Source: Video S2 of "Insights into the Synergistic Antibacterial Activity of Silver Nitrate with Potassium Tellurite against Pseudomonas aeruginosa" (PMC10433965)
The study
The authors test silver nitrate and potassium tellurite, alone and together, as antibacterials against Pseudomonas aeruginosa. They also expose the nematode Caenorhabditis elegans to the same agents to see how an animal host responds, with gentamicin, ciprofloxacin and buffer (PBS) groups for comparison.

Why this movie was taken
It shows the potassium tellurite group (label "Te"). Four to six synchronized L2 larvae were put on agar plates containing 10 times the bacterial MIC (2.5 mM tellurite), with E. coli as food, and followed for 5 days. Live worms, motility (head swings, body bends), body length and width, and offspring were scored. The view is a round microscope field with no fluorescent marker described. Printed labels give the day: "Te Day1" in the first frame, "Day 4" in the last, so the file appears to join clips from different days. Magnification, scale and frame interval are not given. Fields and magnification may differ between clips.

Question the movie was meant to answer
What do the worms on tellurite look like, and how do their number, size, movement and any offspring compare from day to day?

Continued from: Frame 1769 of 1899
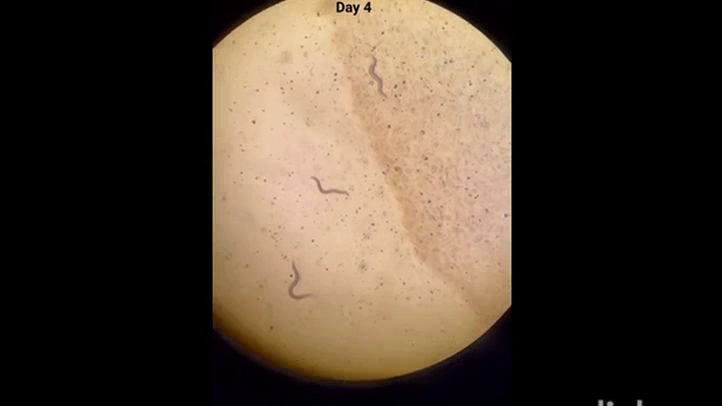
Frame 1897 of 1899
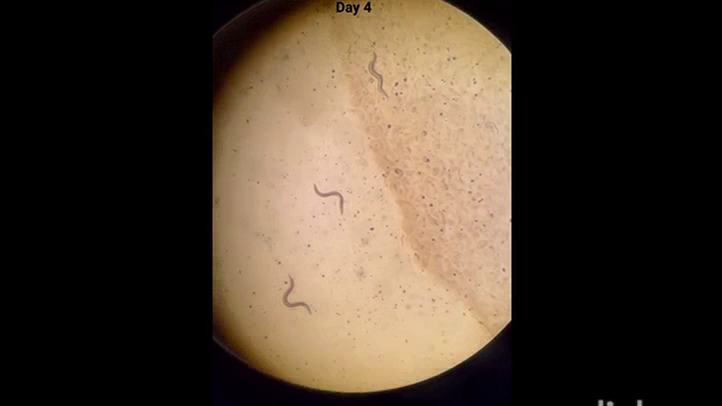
The two day 4 worms off the lawn are still steering and creeping. The middle worm's lawn-facing end curls away from the lawn until it stands almost at a right angle to the body, then largely holds there, while its rear follows by about a sixth of its length. The lowest worm adds an opposite bend at its leading end, turning the J into an S, and its trailing end edges past the neighbouring speck. Motor neurons are probably switching contraction between the two sides at the front as each body moves forward. Both leading ends now point less directly at the lawn, which weakens my food-seeking reading and favors local search. The worm on the lawn creeps slightly forward, leaving a faint mark where its rear lay.

All three tiny larvae remain active. The one within the lawn crawls roughly another two-thirds of its length, the one at the rim creeps on and bends its leading end, and the one outside folds the opposite way, its hook reversing side. Muscle on both sides of these small bodies therefore works. As the movie closes, coordinated movement has been visible on all four days, and offspring have probably hatched and crawled on tellurite. Without controls or a scale, mild slowing or stunting cannot be excluded.

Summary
*C. elegans* crawls by passing bends along its body: motor neurons contract muscle on one side while GABA neurons relax the other. Continued movement on 2.5 mM tellurite therefore reports working nerve and muscle.

On day 1 (frames 1–425), one larva bent, reoriented and travelled about a body length, while a smaller marked larva did not visibly move. On day 2 (from just after 425 to 909), three worms of unequal size crawled until about frame 685, then slowed to creeping and small posture changes, which fits dwelling as well as mild toxicity. On day 3 (913–1385), one worm repeatedly coiled and uncoiled near one spot; another slid in both directions, probably by switching between forward and backward crawling. On day 4 (1389–1897), at least four large worms were present at first. Two beyond the lawn steered and crept. Three tiny larvae also bent and crept, one crawling about two of its own lengths through the lawn.

Coordinated movement thus appeared on all four days, in worms that cannot be matched between clips.

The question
The movie answers partly. It shows living, motile worms each day (frames 341, 685, 1345, 1617). Visible counts were one or two larvae on day 1, three worms on day 2, two or three on day 3, and on day 4 four large and three tiny worms. Seven exceeds the four to six larvae put on a plate, so reproduction on tellurite is likely, though changing fields rule out survival estimates.

Worms spanned about 6–7% of the field diameter on day 1, 9 and 14% on day 2, 11–13% on day 3 and 13–17% on day 4. This suggests growth only if magnification matched. It may not have: in the PBS and gentamicin movies, worms look about a third shorter on day 4 than on day 3. Day 3 worms on tellurite look shorter than those on PBS (about 16–21%), but day 4 worms do not (PBS about 12%), so stunting is unresolved. Movement showed no steady decline, although speed cannot be measured. Day 5 is absent.

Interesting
1. The probable *E. coli* lawn shows no obvious blackening on day 4. In other work, *E. coli* growth is inhibited at about 1 µg/mL tellurite (PMC12348037), hundreds of times below this dose, and the bacteria can reduce it to tellurium. The food may be dead or the available dose low. Confidence is low because lighting varies. Culturing the lawn and measuring tellurium in agar, bacteria and worms would test this.

2. Two large day 4 worms stay beyond the lawn while three tiny larvae creep in and around it. Avoidance of contaminated food is possible, but both large worms in the day 4 PBS clip also lie away from the thick lawn, which favors ordinary exploration. Lawn-leaving counts with and without tellurite, using live and killed bacteria, would separate these.

3. One day 3 worm coiled and uncoiled repeatedly before extending. This could be omega turns or an imbalance between acetylcholine and GABA signalling. A gentamicin worm makes a similar loop on day 2, so the posture is not specific to tellurite. Timed tracking against PBS controls, with aldicarb and levamisole assays, would test synaptic function.

